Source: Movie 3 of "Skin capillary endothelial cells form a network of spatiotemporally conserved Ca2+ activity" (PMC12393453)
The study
The authors use two-photon microscopy to film calcium in the capillary endothelial cells of paw skin in living, anaesthetised adult mice, and return to the same cells later.

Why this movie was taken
It belongs to the description of unperturbed mice (no gene deleted, no drug). Endothelial cells express the calcium sensor GCaMP6s (green, brighter when calcium rises) and H2B-mCherry in their nuclei (magenta). Left: a region on Day 0. Right: the same region 14 days later. Each recording is 300 frames, 3.44 s apart (17 min 12 s), projected from optical sections through 12 µm. Scale bar 20 µm. After the timelapse comes a still maximum intensity projection of GCaMP6s over the whole recording, in a fire colour scale (dark blue low, white high).

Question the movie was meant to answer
How does calcium activity in individual endothelial cells compare between the two days?

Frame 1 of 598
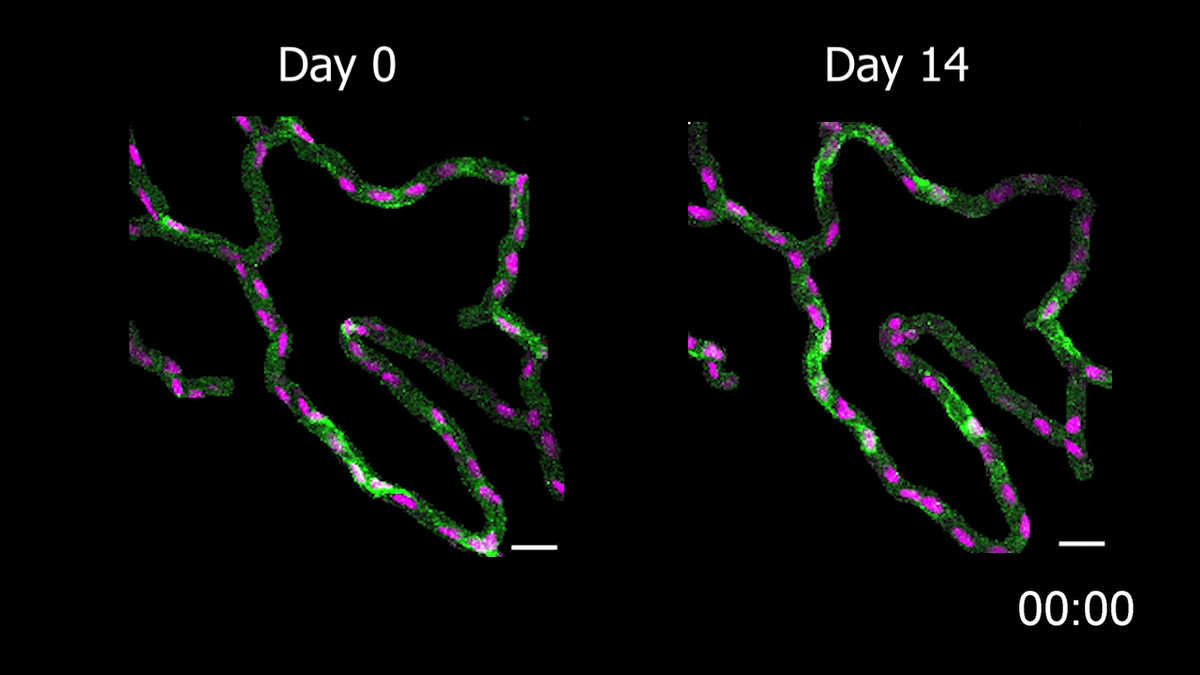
These skin capillaries are narrow tubes of flattened endothelial cells joined end to end, each with one nucleus marked by H2B-mCherry. They carry blood and exchange solutes with the surrounding tissue. Work in other endothelia shows that flow, pressure and chemical signals can raise cytosolic calcium, through IP3-triggered release from the endoplasmic reticulum and entry across the plasma membrane. Pumps then clear it, and the rises can influence nitric oxide production, junctions and gene expression. Nothing has been perturbed here, so the recordings probe spontaneous activity, and the 14-day return asks whether a cell's calcium behaviour is a lasting trait or a passing state.

The plexus has kept its main branches and long hairpin loop across the two weeks, which makes matching cells plausible, though nuclear spacing differs locally. At this instant calcium is patchy on both days: a few cells have strong GCaMP6s signal while neighbours on the same tube stay dim. On Day 0 the brightest stretch lies along the loop's outer limb and at its bend; on Day 14 it includes an earlier part of that limb and a cell midway along the inner limb. One time point cannot separate brief transients from sustained elevation or higher sensor expression, so this mismatch does not yet show that cells changed their behaviour.

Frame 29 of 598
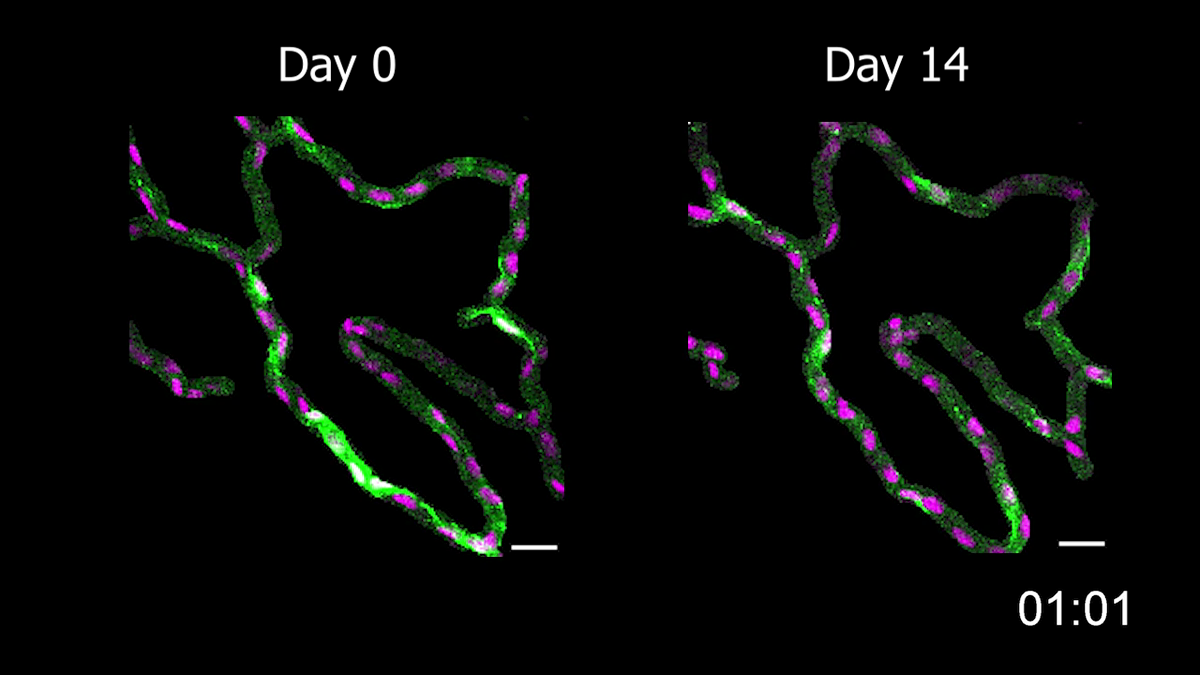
Individual endothelial cells are firing repeated calcium transients, and on Day 0 one rise also moves from cell to cell. The dimming and relighting of cells within a minute largely answers the question left by the first frame, because sensor expression cannot change that fast. On Day 0, the stretch with about four nuclei along the loop's outer limb fades by 00:17 and is mostly dim at 00:30. Meanwhile cells at the bend light by 00:20, then the next cell up the outer limb at 00:24. The near end of the stretch follows at 00:37, the rest by 00:44, and it stays high through 01:01. A cell farther up fires separately at 00:27 to 00:34, falls and rises again.

On Day 14, most events are scattered and brief, but cells high on the outer limb stay raised for the whole minute. The bright mid-inner-limb cell is dim by 00:10 as cells nearer the bend light up.

Repeated release and refilling of endoplasmic reticulum stores is a likely basis. The stepwise Day 0 order suggests a signal handed on through gap junctions or released ATP, although one event could be chance, and the rise stops short of the cells higher up. One minute is too short to compare the two days.

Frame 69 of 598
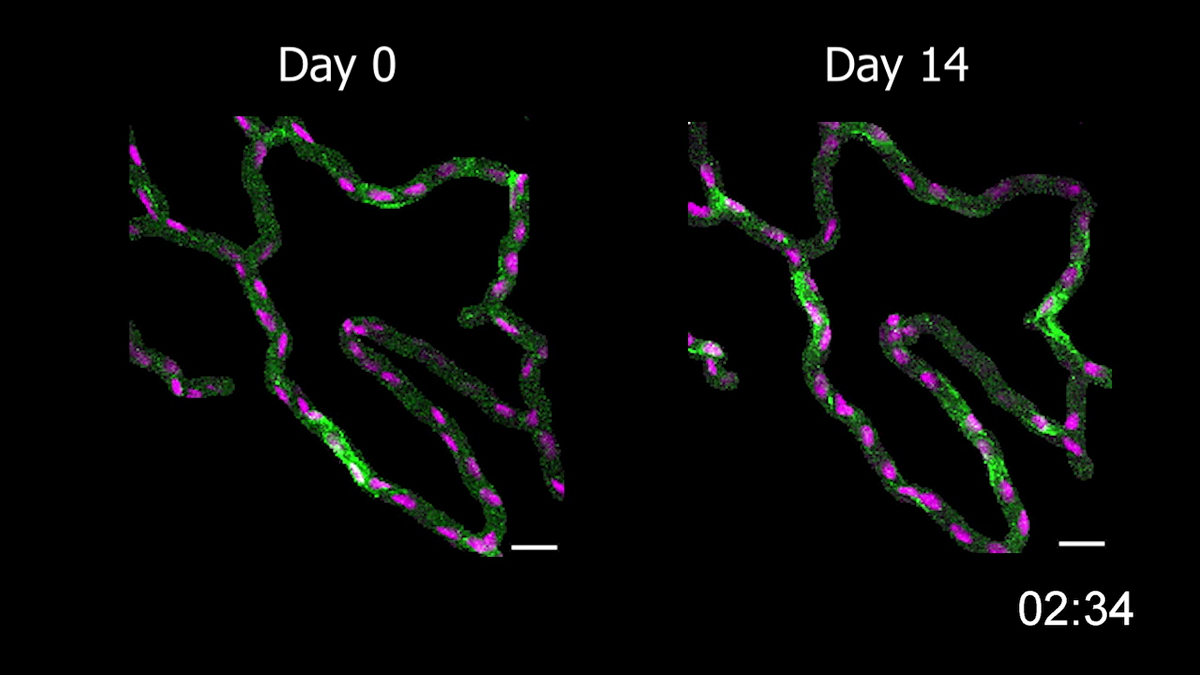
Two firing modes are now clear: short transients that recur in the same cells, and a prolonged elevation. On Day 0, the outer-limb stretch stays high from 01:01 through 02:17 and has partly faded by 02:34, while the loop's bend falls quiet. Staying high this long probably needs calcium entry from outside as well as store release, or release events too close together to resolve; the strongest signal reaches the display limit, which would hide small dips.

On Day 14, the cell at the bend brightens, is quiet by 01:32, fires again at 01:56 to 02:03 and fades, while cells high on the outer limb fire strongly from 01:36 to 01:56. The mid-inner-limb cell rises around 02:03 to 02:17, and as it declines its neighbour toward the bend rises. That order could reflect coupling, but one instance could be chance.

The cells at the kink near the blunt spur fire repeatedly on both days, hinting at preserved activity there. The Day 0 high stretch differs: on Day 14 only its end nearer the bend fires briefly, around 01:46. These windows remain short, so that difference may not last.

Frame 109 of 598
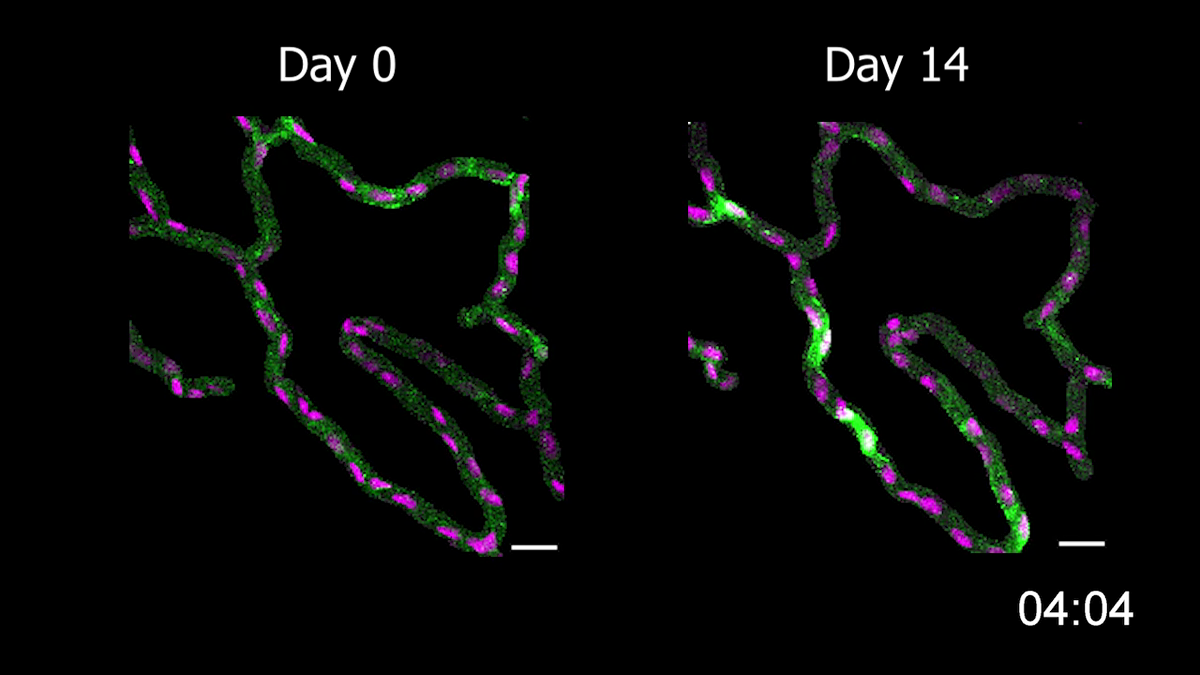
Prolonged calcium elevation turns out to be reversible. On Day 0 the outer-limb stretch stays raised but weakening through 03:02 and shrinks to its end away from the bend by 03:19. Its middle and its end nearer the bend then flash between 03:29 and 03:47 before the whole stretch is dim at 03:50. Pumps have probably overtaken a fading calcium influx, or closely spaced releases have spread out into separate transients.

On Day 14 the cells higher on the outer limb stay active throughout, with the brightest part shifting among adjoining cells. Below them, a cell flashes at 03:36, fades, then lights strongly with its neighbour by 04:04. This pair overlaps the upper end of the Day 0 stretch, weakening my earlier suggestion that this stretch had largely fallen quiet.

The Day 14 inner limb repeats its earlier order: the mid-limb cell fires at 03:50, then cells toward the bend by 04:04. That supports coupling slightly, but the bend also fires at 03:19 without the mid-limb cell visibly firing first, so it does not need that trigger. The kink cells keep firing intermittently on both days, consistent with preserved activity there.

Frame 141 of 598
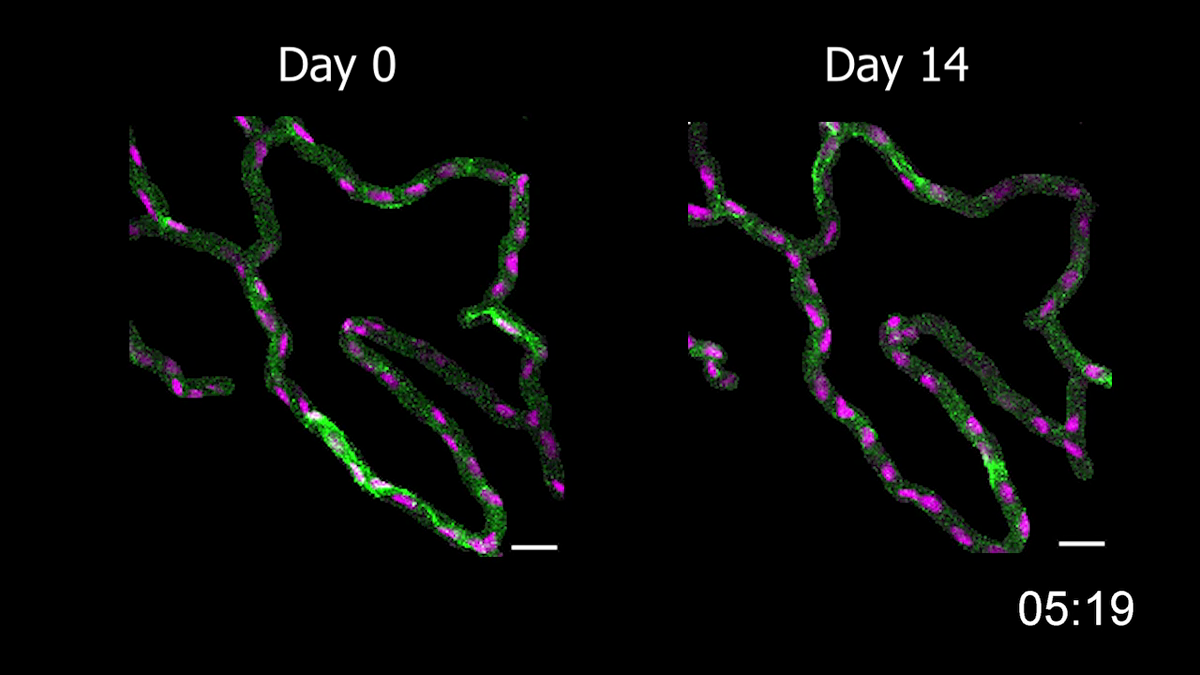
Prolonged calcium elevation can recur in the same endothelial cells. On Day 0, the outer-limb stretch first fires a short transient that starts at its end nearer the bend at 04:11, reaches its middle at 04:14 and its far end at 04:18, about 5 µm/s. After a quiet spell both ends light around 05:06 to 05:09 and the middle joins by 05:16, with weaker signal reaching the bend. Its return suggests these cells are persistently prone to strong signalling, through their own release and entry machinery, coupling or a shared local stimulus. The first order fits spread between neighbours; the second, starting at both ends, does not need it.

On Day 14, the bright outer-limb pair fades within about 15 seconds, and the cells above it quiet by 04:42. A cell between them fires only briefly at 05:06. Inner-limb cells keep firing, but those toward the bend are already active before the mid-limb cell relights at 04:31, weakening the fixed order I suggested. The upper part of the side branch also fires, at 04:45 and from 05:06.

The kink cells are active on both days, repeatedly or for about a minute on Day 0 but briefly around 04:52 on Day 14, so shared activity does not mean identical dynamics.

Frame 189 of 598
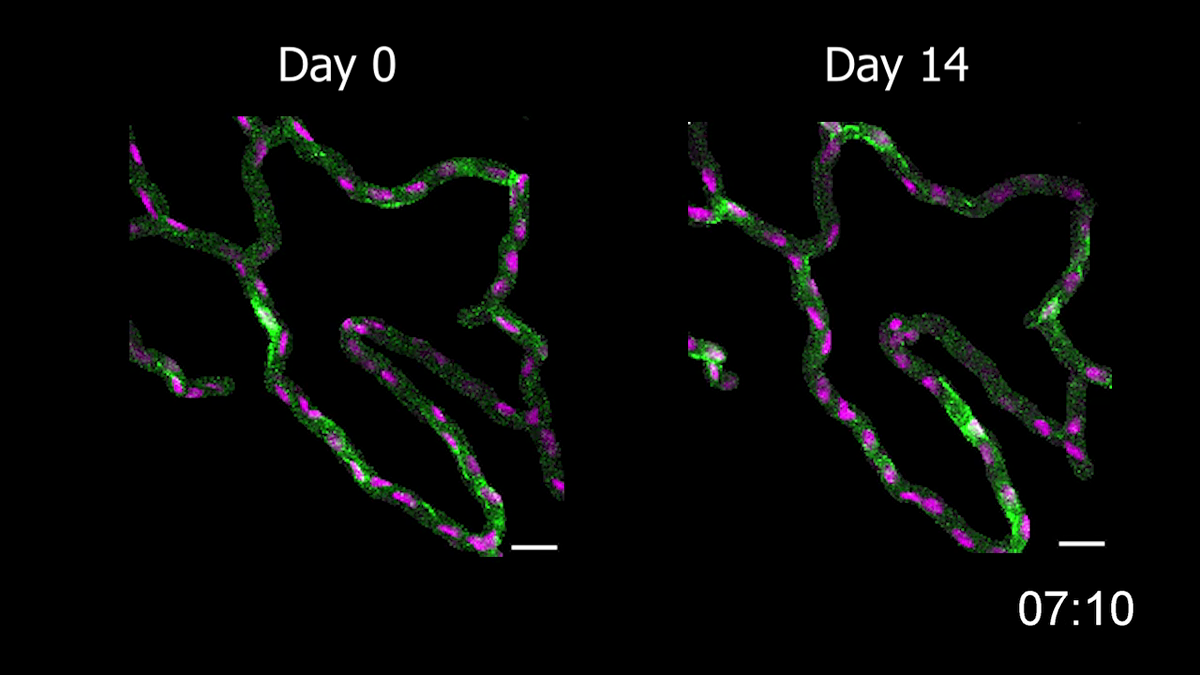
The same places on the network keep generating calcium signals, but their firing is not synchronised. On Day 0 activity moves along the loop: as the outer-limb stretch shrinks to its end away from the bend, cells just past the bend on the inner limb light from 05:23, peak at 05:30 and stay raised past 06:00. The mid-inner-limb cell flashes at 05:40 to 05:47. The stretch has faded by about 06:01, a much shorter episode than the first. The kink cells stay active through 05:54, quiet at 06:14, then fire again.

The cell at the hairpin's inner tip fires on both days: at 05:23 to 05:37 and 05:50 on Day 0, and at 05:37, 06:14 and 06:49 on Day 14. This could reflect store release, clearance and refilling, but the sampling cannot establish a period. On the Day 14 inner limb, the mid-limb cell and the bend light together at 05:37 and 07:10 with weaker signal between, a pattern that a simple cell-to-cell relay explains poorly.

Preserved activity gains support: roughly matching cells high on the outer limb fire on both days (07:10 and 06:49), and the kink and tip remain active. The mid-inner limb fires on both days too, but more briefly on Day 0.

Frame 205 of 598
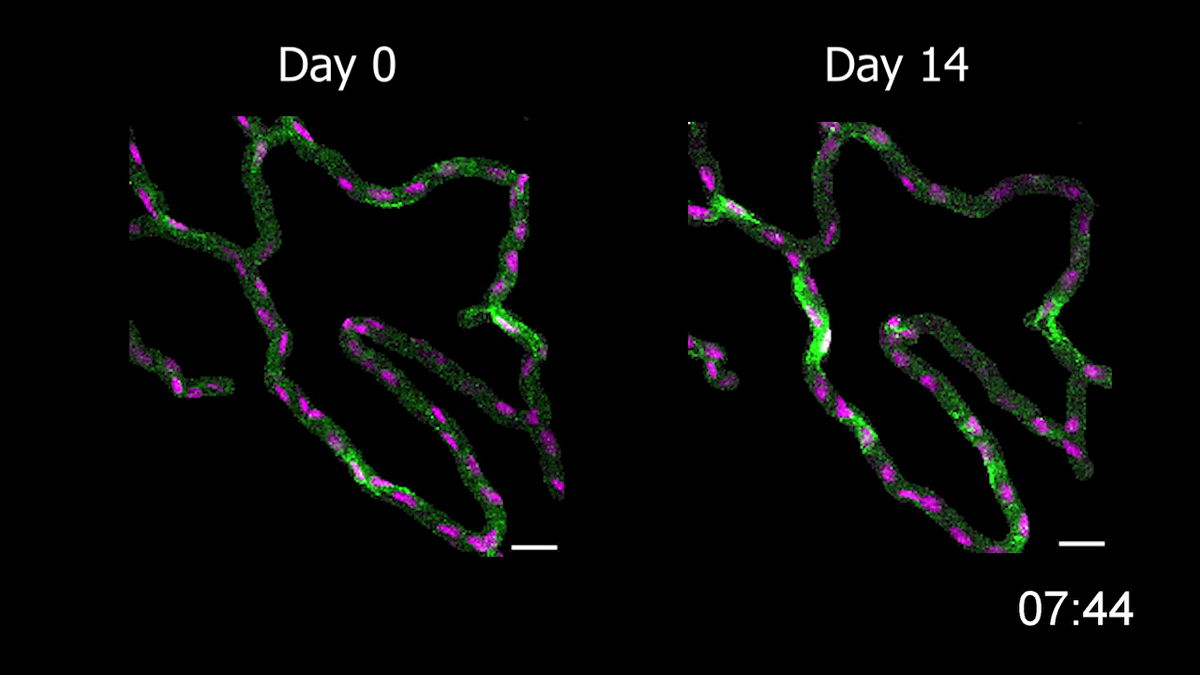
The network's active cells are mostly re-firing, now in bursts of tens of seconds. On Day 0, the outer-limb stretch lights again from 07:03 together with the bend. Its far end dims after 07:13, while its middle and its end nearer the bend are strongest at 07:16 to 07:27 and still partly lit at 07:44, as the kink cell comes on. The inner-limb cells just past the bend fire with it at 07:10 to 07:27. The first two-minute plateau therefore looks like one mode of these cells, not their fixed behaviour.

On Day 14, cells high on the outer limb fire at 07:27, quiet, then fire more strongly at 07:44. A cell lower down brightens both times, though those between stay dimmer. This could reflect a shared stimulus, subthreshold coupling or coincidence. Quick relighting suggests that calcium clearance and channel recovery take only seconds.

Location is being preserved better than timing: high outer-limb and kink cells fire on both days, while the hairpin's other limb stays largely silent on both, apart from one short Day 14 transient at 07:34. Silence may thus persist too.

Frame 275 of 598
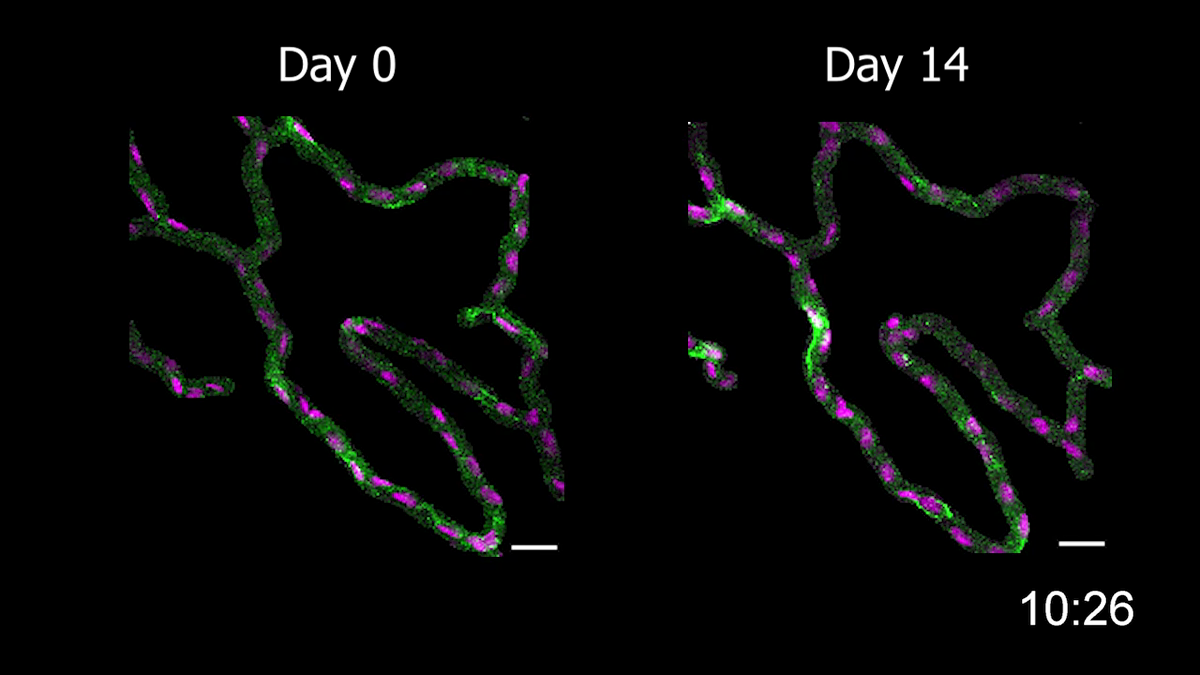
Neighbouring endothelial cells on the same tube sometimes take turns to fire, which points toward some control within single cells. On Day 14 the cells high on the outer limb are bright at 09:34. By 09:58 they have dimmed and the next cell toward the bend is lit, and by 10:26 the high cells are bright again. Blood flow should be almost the same along this unbranched stretch, so a shared flow stimulus explains the alternation poorly. Differences in receptors, store filling or recovery from the last release are likelier, though brief coupling could be missed. It is not a rule, because these cells lit together at about 02:40.

On Day 0 the outer-limb stretch has another strong episode from 08:29, and its middle and near end flare again at 09:10 to 09:20. The bend lights earlier, from 07:51, and stays lit until 09:13, so it does not simply follow the stretch.

Location again persists better than timing: kink cells recur on both days, and Day 14 cells matching the Day 0 stretch fire strongly but for only seconds, at 08:46, 09:13 and 09:24. The mid-inner limb fires on both days, though on Day 0 its main transient is a short one at 08:05. The separate short capillary is more active on Day 14.

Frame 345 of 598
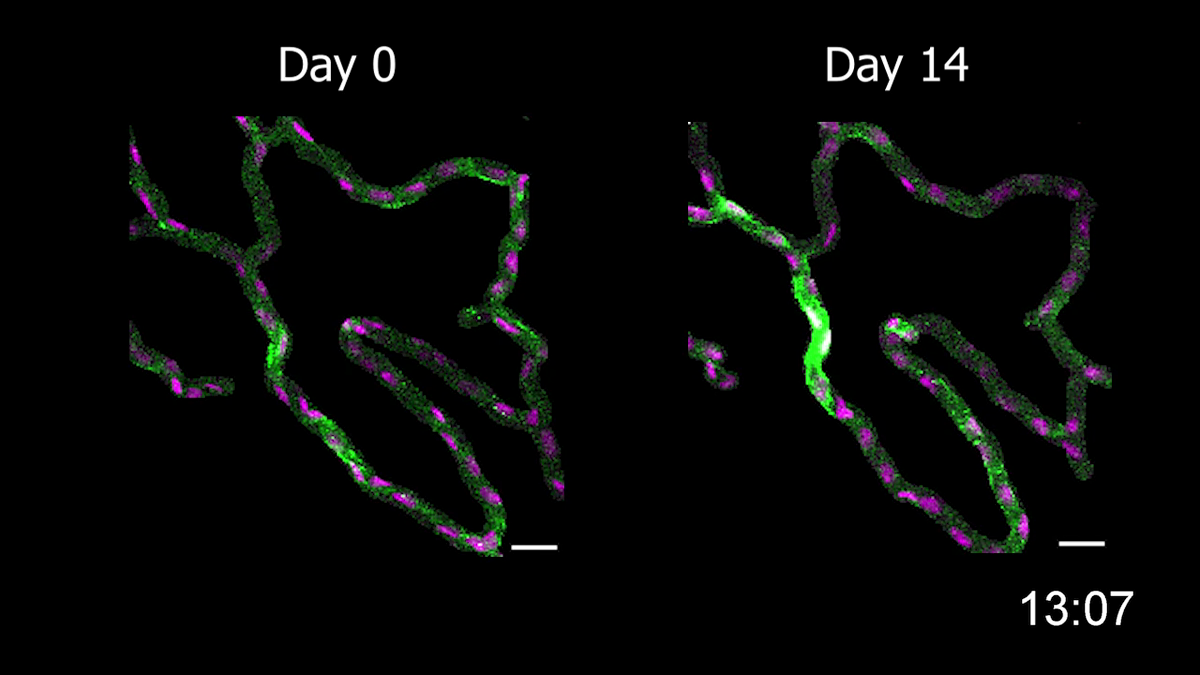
The Day 14 endothelial cells can also raise calcium strongly as a group, and the rise spreads from one place. The cells high on the outer limb are quiet by 11:45, flash briefly together at 12:12, and the cell below fires at 12:19. A sustained rise then starts at 12:29 in the lower part of the high group. The adjoining cell toward the junction is intensely lit by 12:43, the cells beyond that by 12:50, and the cell on the other side, together with those past the junction, by about 13:00. Adjoining cells spanning at least four nuclei are now lit. Recruitment in both directions over half a minute fits a signal passing between neighbours, so coupling may sometimes override the single-cell control suggested by turn-taking. Sustained calcium entry may add to store release. The side branch stays dim, so the response is local.

On Day 0, the outer-limb stretch fires strongly at 10:53, fades by 11:45 and partly relights at 13:07; the matching high outer-limb cells light from 12:36 to 13:21, more weakly than on Day 14. Preferred sites thus persist better than signal strength. The short capillary fires on Day 0 at 11:48, and the mid-inner limb remains less active than on Day 14.

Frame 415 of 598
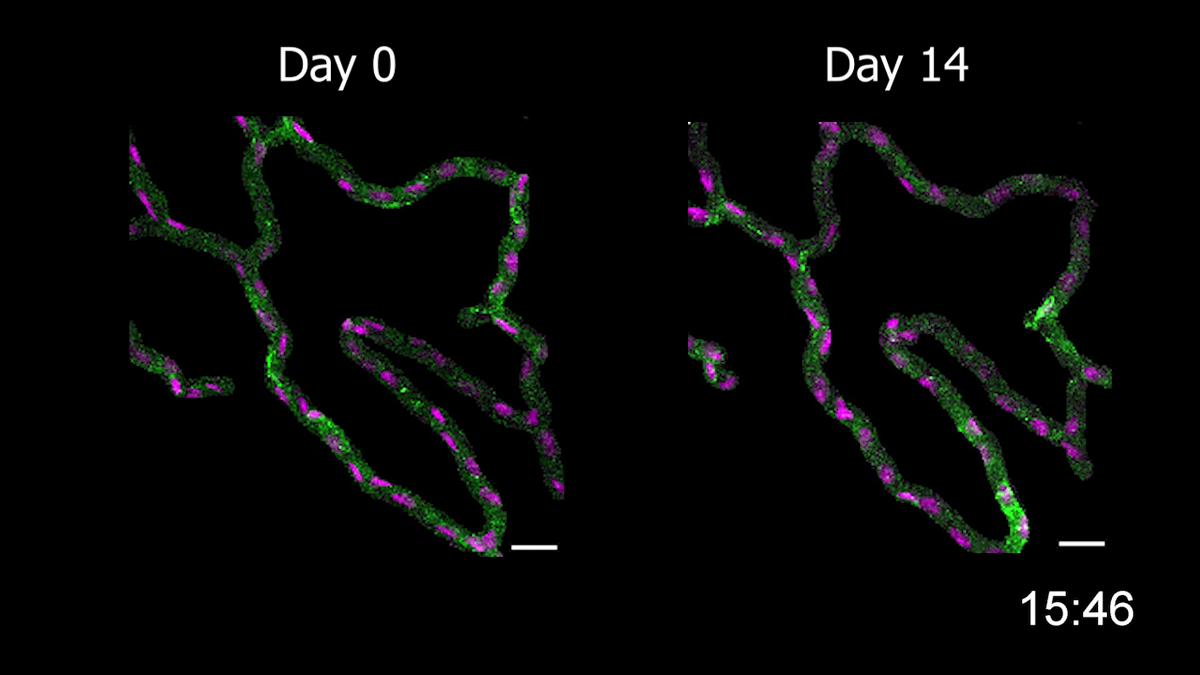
The long calcium plateau is a mode the network uses on both days, though in different cells. On Day 14, the high outer-limb group and the cells beyond the junction stay strongly lit through 13:59, with only weak signal at the base of the side branch. By 14:26 the group has shrunk toward its middle and the cells past the junction are fading; by 14:54 one cell is the main remnant, and by 15:18 the stretch is quiet. This staggered ending suggests that each cell ends its own elevation, perhaps as entry falls and pumps catch up, even if a shared signal helped start it.

On Day 0, the outer-limb stretch fades by 14:26 and is only modestly active at 15:46. The high outer-limb cells and kink are lit at 15:18 and the bend from 15:25, while on Day 14 the kink and bend light at 15:46. Preferred sites therefore continue to recur without matching timing, and the Day 0 mid-inner limb remains comparatively quiet.

